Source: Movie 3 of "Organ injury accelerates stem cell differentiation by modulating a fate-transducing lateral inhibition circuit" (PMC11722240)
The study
The authors image the midgut of living, feeding adult flies through a window cut in the dorsal cuticle, follow Notch reporter signal in single cells, and compare healthy guts with guts injured by feeding bleomycin, a DNA-damaging drug.

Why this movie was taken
It is a close-up of one cell from a healthy (no bleomycin) gut of a 3-day-old female, cropped from a wide-field movie. NRE-GAL4 (Notch Response Element) drives UAS-TransTimer, which makes two proteins: a fast-folding, destabilised GFP (matures in about 0.1 h, half-life about 2 h) reporting current Notch activity, and a slow-folding, stable RFP (matures in about 1.5 h, half-life about 20 h) reporting recent activity. Left panel: merge, GFP green, RFP magenta. Middle: GFP alone, inverted gray. Right: RFP alone, inverted gray. Each frame is a projection of a confocal z-stack, taken every 7.5 min; clock in hours, 0 to 20.5 h. Scale bar 5 µm.

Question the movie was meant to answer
How do the GFP and RFP signals of a single cell in a healthy gut behave over about 20 hours?

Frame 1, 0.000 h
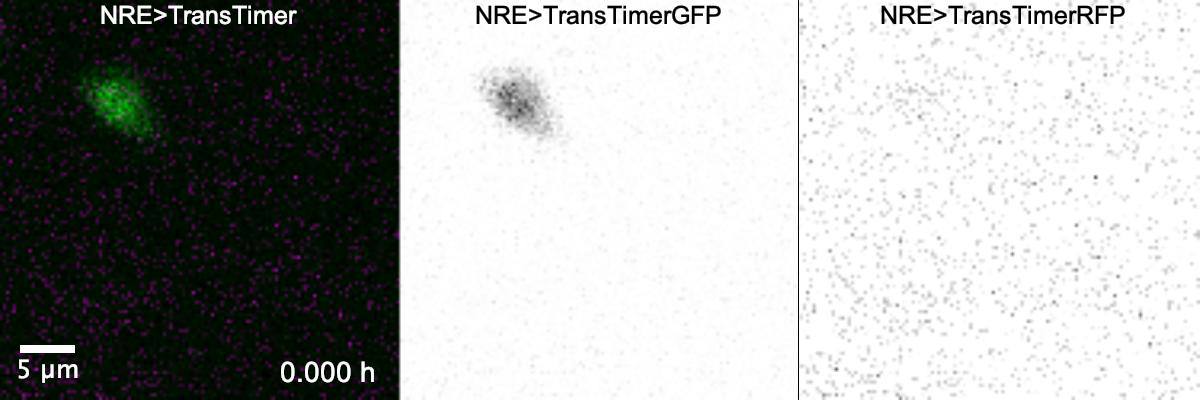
The adult fly midgut is a one-layered epithelium of large absorptive enterocytes and scattered enteroendocrine cells, renewed by small basal stem cells. In earlier work, stem cells present Delta to neighbouring sibling cells. Delta binding lets proteases release Notch's intracellular domain, which enters the nucleus and joins Su(H) to switch on target genes. Strong Notch activity commits a cell to become an enteroblast and then an enterocyte, whereas cells with low activity can remain stem cells. This movie asks how that decision unfolds in one cell of an uninjured gut: whether signalling rises, holds or fades over 20 h.

The cell is already transcribing the Notch reporter: destabilised GFP fills a compact, slightly elongated body about 7 µm long, a size that fits a progenitor rather than a mature enterocyte. RFP is at the edge of detection, at most a trace above the noise around the cell. Since RFP matures more slowly and then persists, the cell probably has no long history of strong Notch activity. Either signalling began recently, or it has been too weak to build up much RFP; one frame cannot separate these, and bleed-through from GFP could supply such a faint trace. GAL4 and UAS each add a step of transcription and translation, so GFP also trails Notch activation itself. Whether this cell is a stem cell or a new enteroblast remains open.

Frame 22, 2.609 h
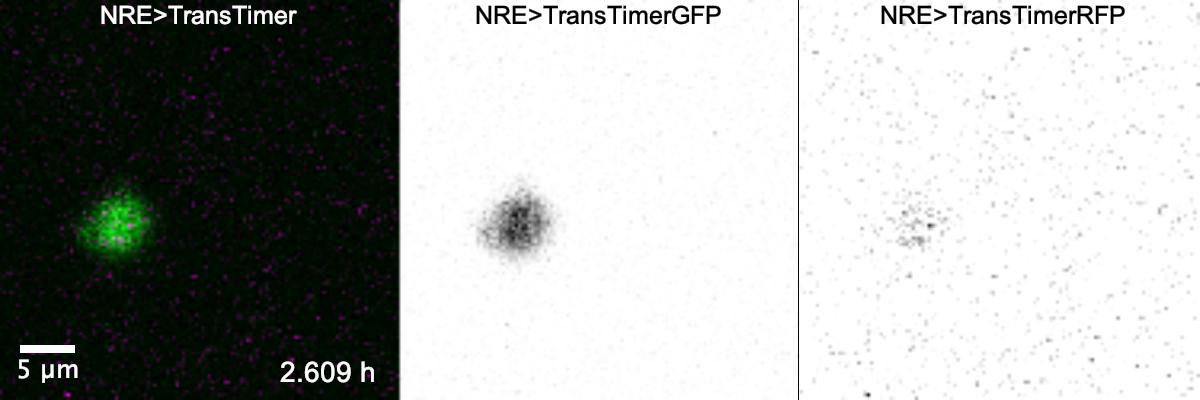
The cell keeps making Notch reporter, and its RFP now rises clearly out of the noise. With a half-life of about 2 h, the starting GFP alone would have dropped to roughly 40%. Instead GFP stays near its starting level through about 1.5 h, then steps up to nearly twice that density by 1.7 h and keeps it, so synthesis is at least matching decay. This fits sustained or rising Notch activity, although persisting GAL4 could prolong synthesis after Notch itself changes. RFP flickers at the noise limit at first, becomes steady over the cell from about 1.7 h and is clearer now, as expected when protein made one to two hours ago finishes maturing. That favours fairly recent onset, but slow build-up from weak signalling remains possible.

Part of the step may not be new protein. Between 1.5 and 1.7 h the tapered cell becomes rounder and begins a shift of about 12 µm that lasts until 2.1 h, and rounding or tilting could stack more GFP in the projection. Neighbouring cells in the paper's wider crop of this gut shift in much the same way at that time, so the gut wall probably carried the cell. No division is visible.

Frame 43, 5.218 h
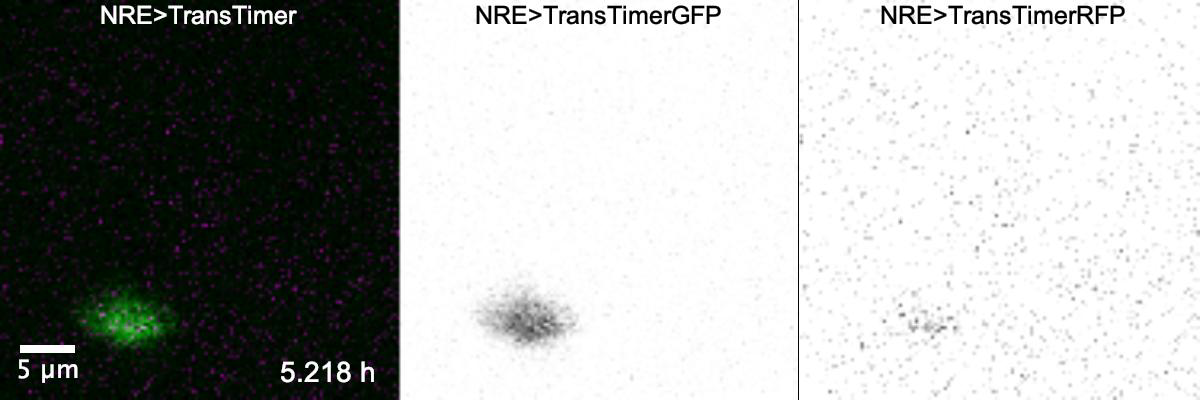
The cell is building up Notch output: both reporters climb until about 4.8 h, and the weak signal at 5.2 h is a passing loss of view. RFP stays faint to 3.5 h, then roughly triples to a clear peak at 4.8 h, while GFP reaches its densest so far. The noise around the cell does not thicken to match, so stable RFP is probably accumulating from signalling over the preceding hours, as sustained or rising Notch activity would produce.

The sharp dips are not Notch switching off. GFP and RFP fall together at 3.6-3.7 h and recover in one 7.5 min step, and they flicker again from 4.7 h, pairing bright frames with pale ones. Even if synthesis stopped completely, decay would remove only about 4% of GFP and under 1% of RFP between frames. A shared cause is likelier: the cell tilting, or tissue moving in depth.

The cell becomes flatter and longer, roughly 8 µm, and shifts several micrometres back and forth, including 6 µm in the last step, which suits gut movement better than directed migration. It does not visibly divide.

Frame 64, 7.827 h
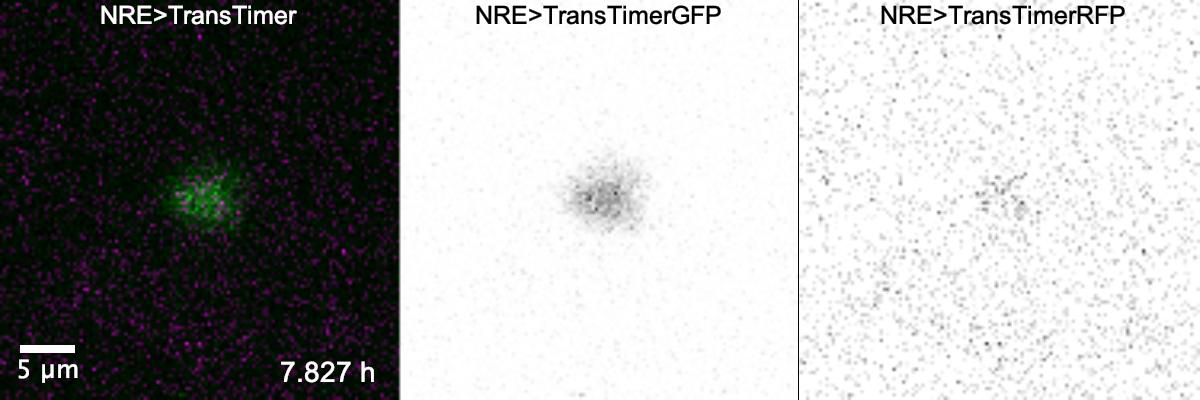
The cell is still actively making Notch reporter, but output climbs little further in this interval. At 7.5 h GFP is clearly denser than at the start of the movie, whereas without synthesis a 2 h half-life would have left less than a tenth. RFP stays mostly at the level it had reached near 4.5 h, with clear peaks at 5.7 and 7.3 h. Sustained Notch signalling is the simplest explanation, though persisting GAL4 may contribute.

The sharp swings are probably not Notch switching on and off. GFP and RFP strengthen together between 5.2 and 5.7 h, too quickly for RFP that needs about 1.5 h to mature. Both weaken again between 7.5 and 7.8 h, when decay alone could remove only about 12% of GFP and almost no RFP. Changing depth or tilt of the cell in the moving gut is likelier.

The gut moves strongly here, carrying the cell about 12 µm between 7.3 and 7.6 h alone. At 5.6 h a faint GFP tail extends from the cell, but one frame later the tail is gone and the cell lies 4 µm toward that side, so movement during the z-stack explains it better than a protrusion. No division is visible, and whether the cell is committing to an enteroblast fate remains open.

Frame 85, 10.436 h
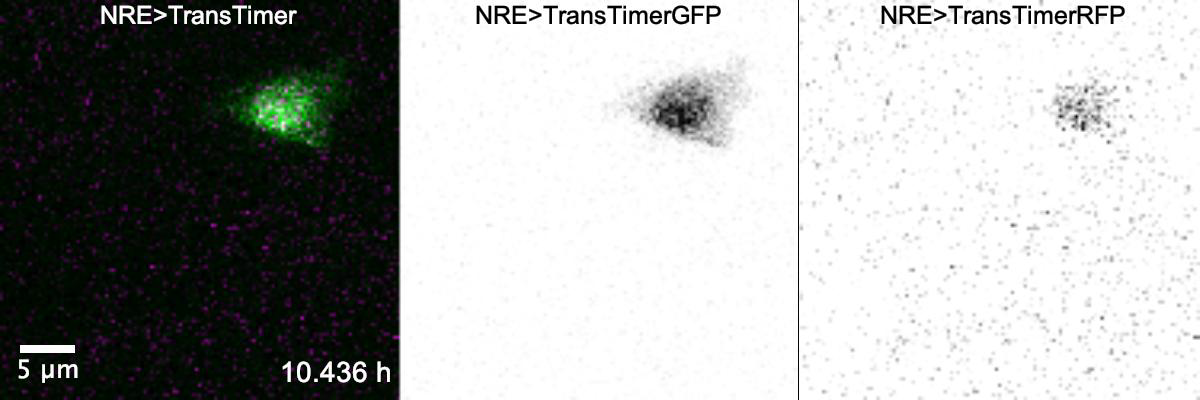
The cell is sustaining Notch reporter synthesis, and its output now looks stronger than in the first hours. In well-seen frames GFP is denser than before 8 h, although a 2 h half-life would have more than halved it without new protein, and RFP is roughly double its level at 6-7 h. Stable protein from continued signalling has probably accumulated, with persisting GAL4 a possible contributor. Both reporters still collapse together for one frame at a time, at 8.1, 8.3 and 9.8 h, and return within 7.5 min, so these are losses of view rather than Notch pulses.

At 9.2 h two unequal bodies carry both reporters, and at 9.8 h two similar pale ones do. Each time a single cell returns in the next frame. Mitosis in this tissue takes 30-60 min, and gut movement during a z-stack is known to duplicate cells (PMC6277200). Movement is therefore likelier than division.

At 9.4 h an RFP-rich, GFP-poor body appears at the field edge for one frame, probably a neighbour brought in by tissue movement.

The cell becomes angular with tapered edges. In other work, resting enteroblasts are oval and activated ones irregular with protrusions (PMC6936859), so this could be an early sign of activation, but tilt could also produce it. Its fate remains open.

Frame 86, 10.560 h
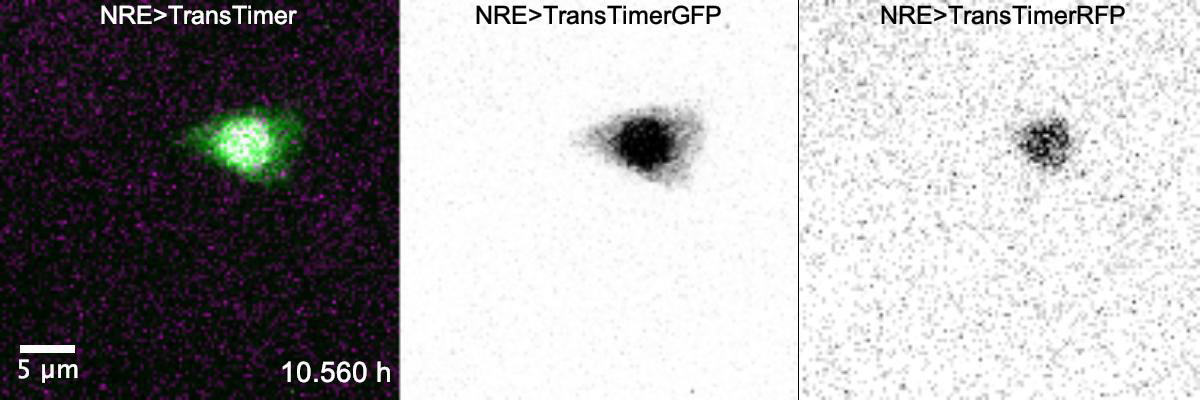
The cell still carries both Notch reporters, but their abrupt brightening over 7.5 min is unlikely to mean that Notch signalling surged. RFP needs about 1.5 h to mature, so new transcription could not raise it this quickly, yet it strengthens together with GFP. The noise in the cell-free surroundings also becomes denser, so changed detection probably contributes, perhaps along with a better-placed cell; signal levels before and after this point should not be compared directly.

The clearer view does show where the reporter sits. A rounded core about 4-5 µm across holds the densest GFP and nearly all detectable RFP, while fainter GFP fills a tapered body about 10 µm long. The core is probably the nucleus with the thickest part of the cell, and the periphery thin cytoplasm. This angular outline, largely kept from the previous frame, still fits a progenitor. The cell shifts 4-5 µm without visible division, more likely carried by gut movement than migrating. Its fate remains unresolved.

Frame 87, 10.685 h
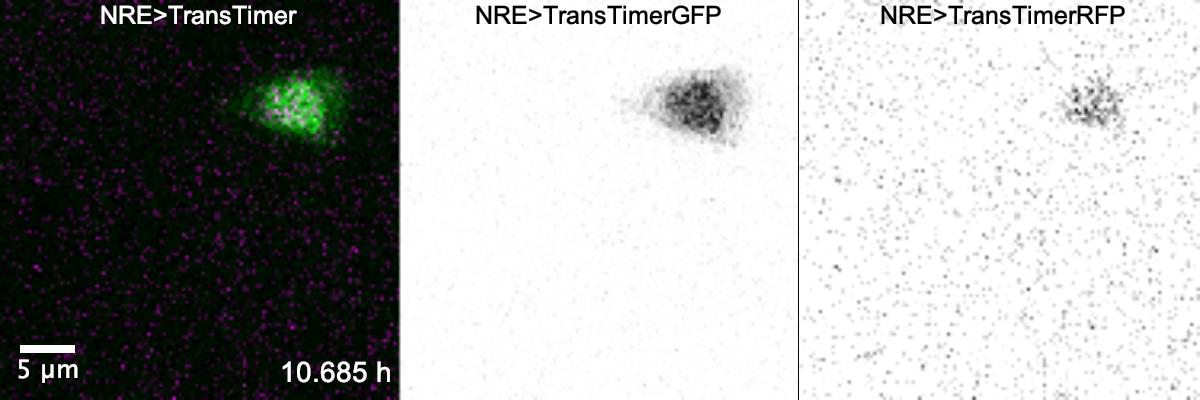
The cell's Notch output probably did not change in these 7.5 min, although both reporters are clearly paler. Even with synthesis fully stopped, decay would remove only about 4% of GFP and under 1% of RFP, far less than the loss seen. The noise in the cell-free surroundings thins out as well, so the detection change suspected in the last frame has probably reversed, and the brightening there was a passing excursion rather than a pulse of signalling. A slight change in the cell's depth may add to the dimming.

The cell keeps its organisation: a thick core, probably including the nucleus, still holds the densest GFP and nearly all detectable RFP, with thin cytoplasm tapering to one side. The mottling inside the core is more likely noise than protein clusters. The whole cell shifts about 6 µm with its wedge shape and orientation intact, which suits passive carriage by the gut better than crawling. It has not divided, and its fate remains open.

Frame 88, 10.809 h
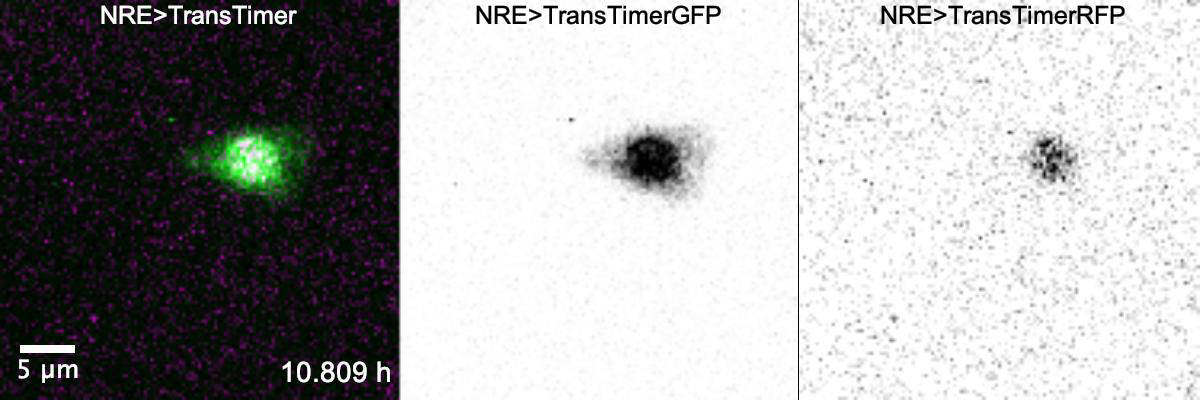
The cell's Notch output again probably did not change, although GFP and RFP in the core both became denser within 7.5 min. Newly made RFP could not have matured in that time, and the noise in the cell-free surroundings thickened once more. My last note called the earlier brightening a passing excursion, but its return suggests that detection is fluctuating between frames, perhaps together with how well the cell sits in the imaged depth.

The cell's internal layout is now clearer. A rounded core about 4-5 µm across, more compact than before, holds the densest GFP and nearly all detectable RFP, while faint GFP marks cytoplasm extending to a tapered tip on one side and a broader skirt on the other. This strengthens the case that the core includes the nucleus. The whole cell, about 12 µm long, shifts roughly 6 µm with its wedge orientation kept, again suiting gut movement. The longer-visible tip may reflect better detection rather than growth. There is no division, and fate remains open.

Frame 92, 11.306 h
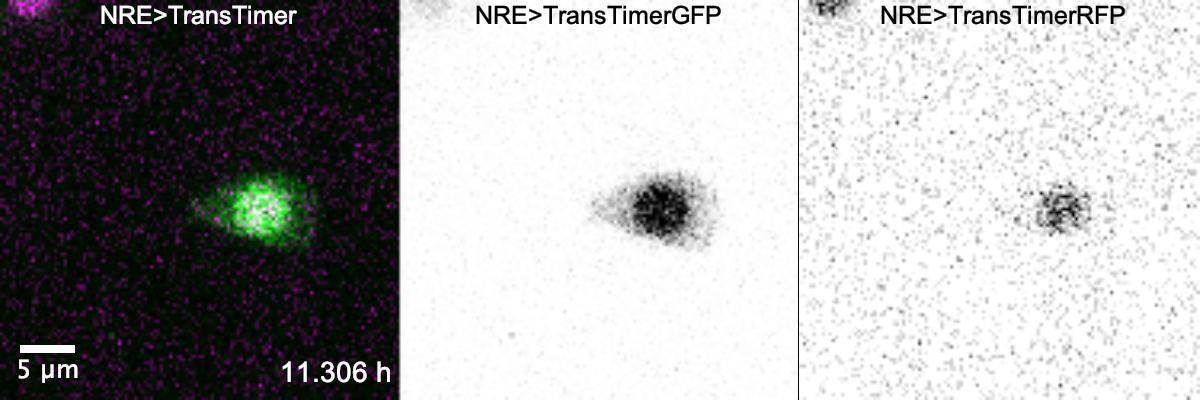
The cell is still holding its Notch output: GFP stays dense in a rounded core about 5 µm across, with faint cytoplasm tapering to one side. GFP and RFP pale together at 10.9 h and recover within 7.5 min, so this is again detection or depth, not signalling. The slight paling by the end is no larger than that flicker. Half an hour without synthesis would cost only about 16% of GFP, so a recent Notch shutdown could still be hidden.

At 11.3 h an RFP-rich body nearly lacking GFP returns to the field edge, where a similar one showed for a single frame at 9.4 h. The paper's wider crop of this gut shows it to be a compact cell lying against a strongly double-positive one, so autofluorescent gut contents are an unlikely source. It probably had strong Notch activity that declined hours ago. Our cell shows the opposite balance, consistent with more current signalling. Our cell shifts 3-4 µm just as this neighbour appears, and the direction fits tissue carrying both. There is no division, and fate remains open.

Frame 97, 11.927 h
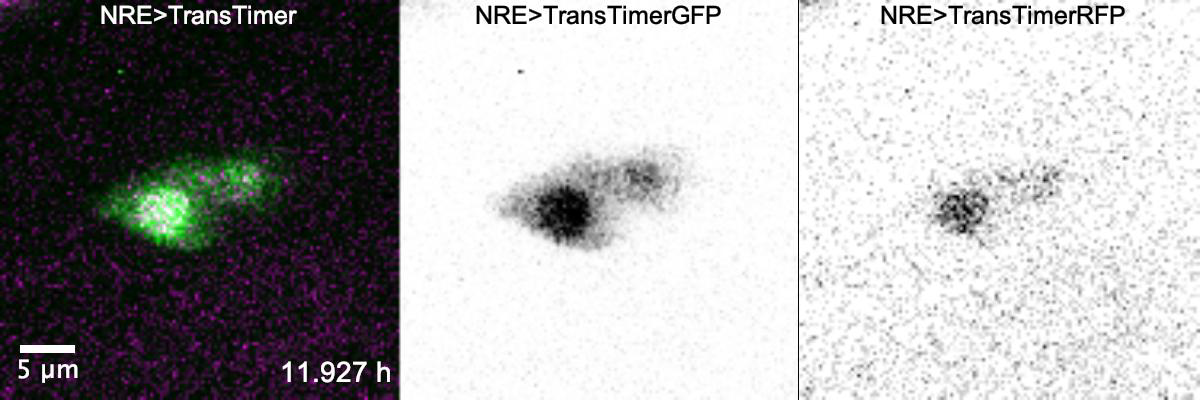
The cell is probably still holding its Notch output, and the apparent split at 11.9 h is unlikely to be a division. From 11.4 to 11.8 h it keeps its wedge shape while GFP and RFP pale together, and both are dense again 7.5 min later. Stable RFP cannot be lost and remade that fast, so this is again depth or detection, not Notch switching off and on.

At 11.9 h a paler body containing both reporters appears, joined to the main cell by a faint bridge. It lies almost exactly where the core lay one frame earlier, while the dense core, still about 5 µm across, now sits roughly 8 µm away. A gut contraction during the z-stack, recording the cell in both places, explains this well and resembles the 9.2 h double image. The cell did not visibly round up beforehand. A dividing cell or hidden neighbour remains possible; persistence of two bodies would be needed to support either.

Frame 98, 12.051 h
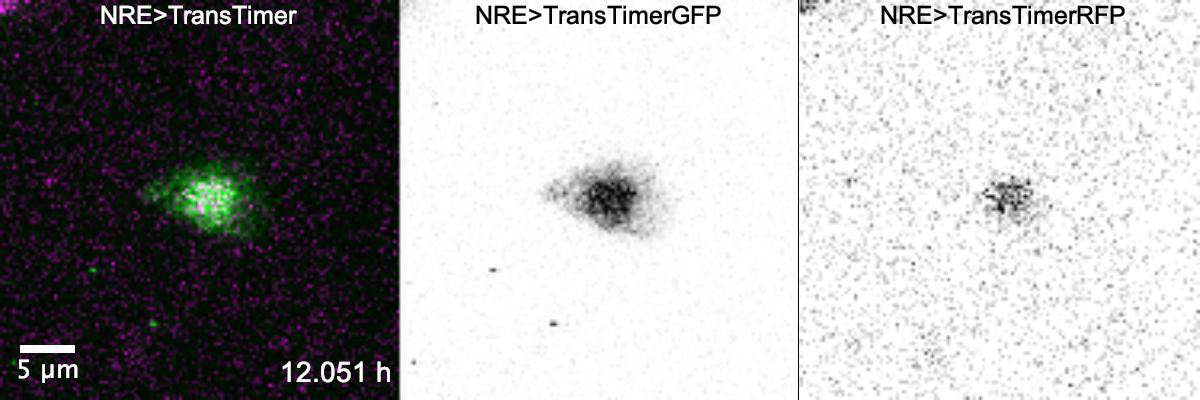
The cell did not divide: one wedge-shaped cell with a single core remains, and the paler second body and its bridge are gone. Daughter cells would not fuse within 7.5 min, and the core now lies between the two places recorded before, about 4 µm from each. This supports the earlier reading that gut movement during the z-stack captured one cell twice, although a neighbour slipping out of the imaged depth is not fully excluded.

Notch output probably did not change either. GFP and RFP in the core both pale, but decay alone would remove only about 4% of GFP and under 1% of RFP, so depth or detection is the likelier cause. The cell keeps its layout: a core about 5 µm across holds nearly all detectable RFP, with faint GFP-filled cytoplasm tapering to the same side over a total length of about 11 µm. It still looks like an undivided progenitor, and its fate remains open.

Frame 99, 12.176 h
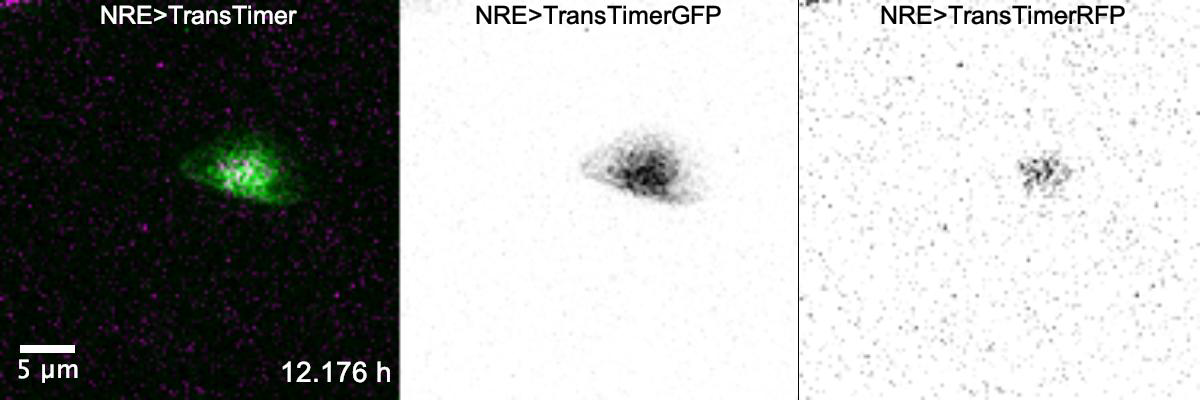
The cell remains single for a second frame, with one core and no second body, which further weakens division as the explanation for the 11.9 h double image. A neighbour hidden outside the imaged depth is still not strictly excluded.

Notch output probably has not changed. GFP and RFP in the core both pale slightly, but the noise in cell-free surroundings thins too, and stable RFP should lose under 1% in 7.5 min, so this fits the detection flicker seen before.

The cell keeps its length of about 11-12 µm and its core, probably nucleus plus surrounding cytoplasm, while GFP now outlines one long, nearly straight edge between a tapered tip and a thin extension at the opposite end. A slight tilt could reveal this edge without real reshaping. The cell shifts about 4 µm, and the RFP-rich body at the field's edge recedes in a broadly matching direction, which favours tissue carrying both over crawling. Fate remains open.

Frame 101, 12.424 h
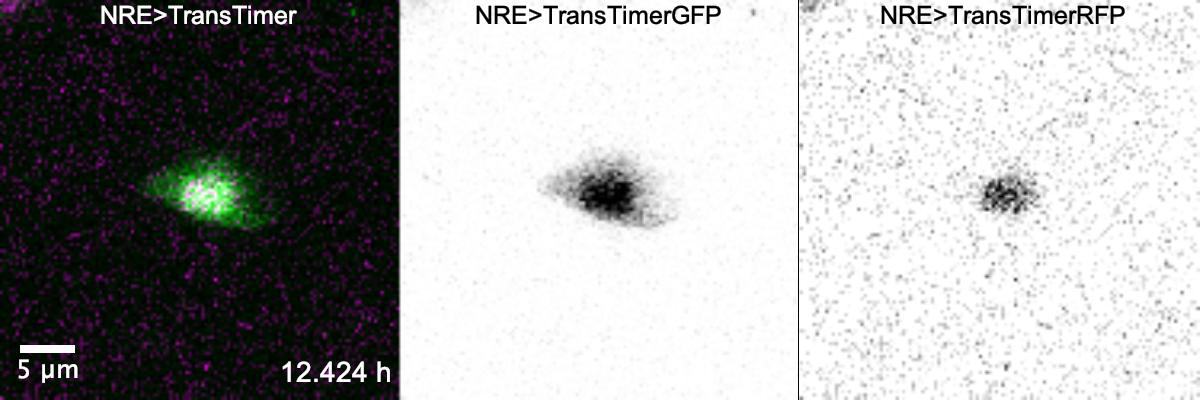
The cell is probably still holding its Notch output rather than raising it, although GFP and RFP in the core both become denser by 12.3 h and stay dense at 12.4 h. RFP made in response to a new signal could not mature within 7.5 min, and noise in the cell-free surroundings also thickens, so detection or depth again explains the jump. Dense GFP about 2 h after 10.4 h, when decay alone would have halved it, still favours continued synthesis, within the limits of that flicker.

Even in this clearer view the cell remains single, with one core about 5 µm across, making a division at 11.9 h unlikelier still. The tapered tip, opposite extension and long edge between them persist as the cell drifts about 4 µm. That makes the edge more probably part of the cell's real shape than a momentary effect of tilt, as I suggested earlier. Its fate remains open.

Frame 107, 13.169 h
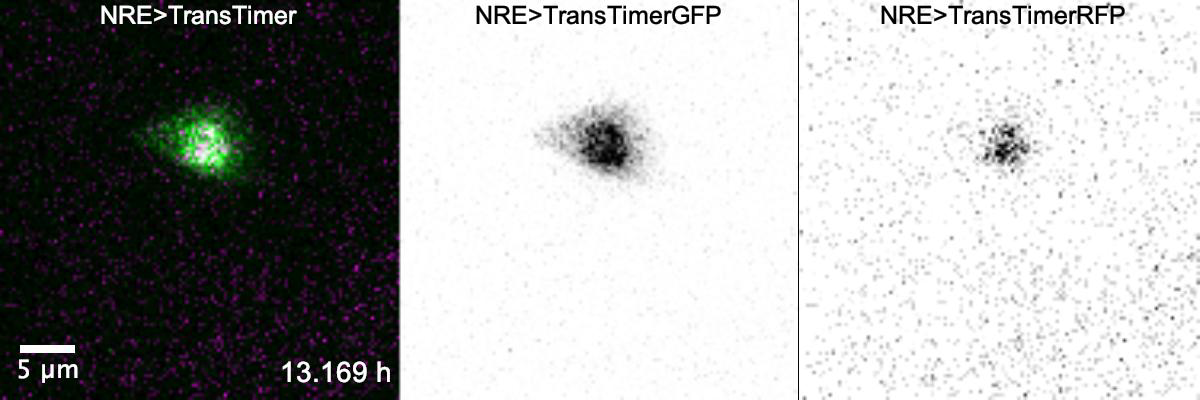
The cell is probably still holding its Notch output. GFP in the core is about as dense at 13.0 h as at 12.4 h, but stopping synthesis for that long would remove only about 20%, so a very recent decline could be hidden. GFP and RFP pale together at 12.7 h, recover, then pale again at 13.2 h, too fast for stable RFP to be lost and remade. The core stands out at 13.0 h without thicker surrounding noise, so cell depth probably contributes to this flicker alongside detection.

At 12.9 h the core stretches to about 7 µm across the cell's long axis, but it is back to about 5 µm one frame later with no second body. Tilt or movement during the z-stack explains this better than a division attempt.

The tapered tip persists, whereas the opposite extension shortens and is barely visible by 13.2 h. I treated both as lasting shape; the extension may have retracted or tilted from view. Fate remains open.

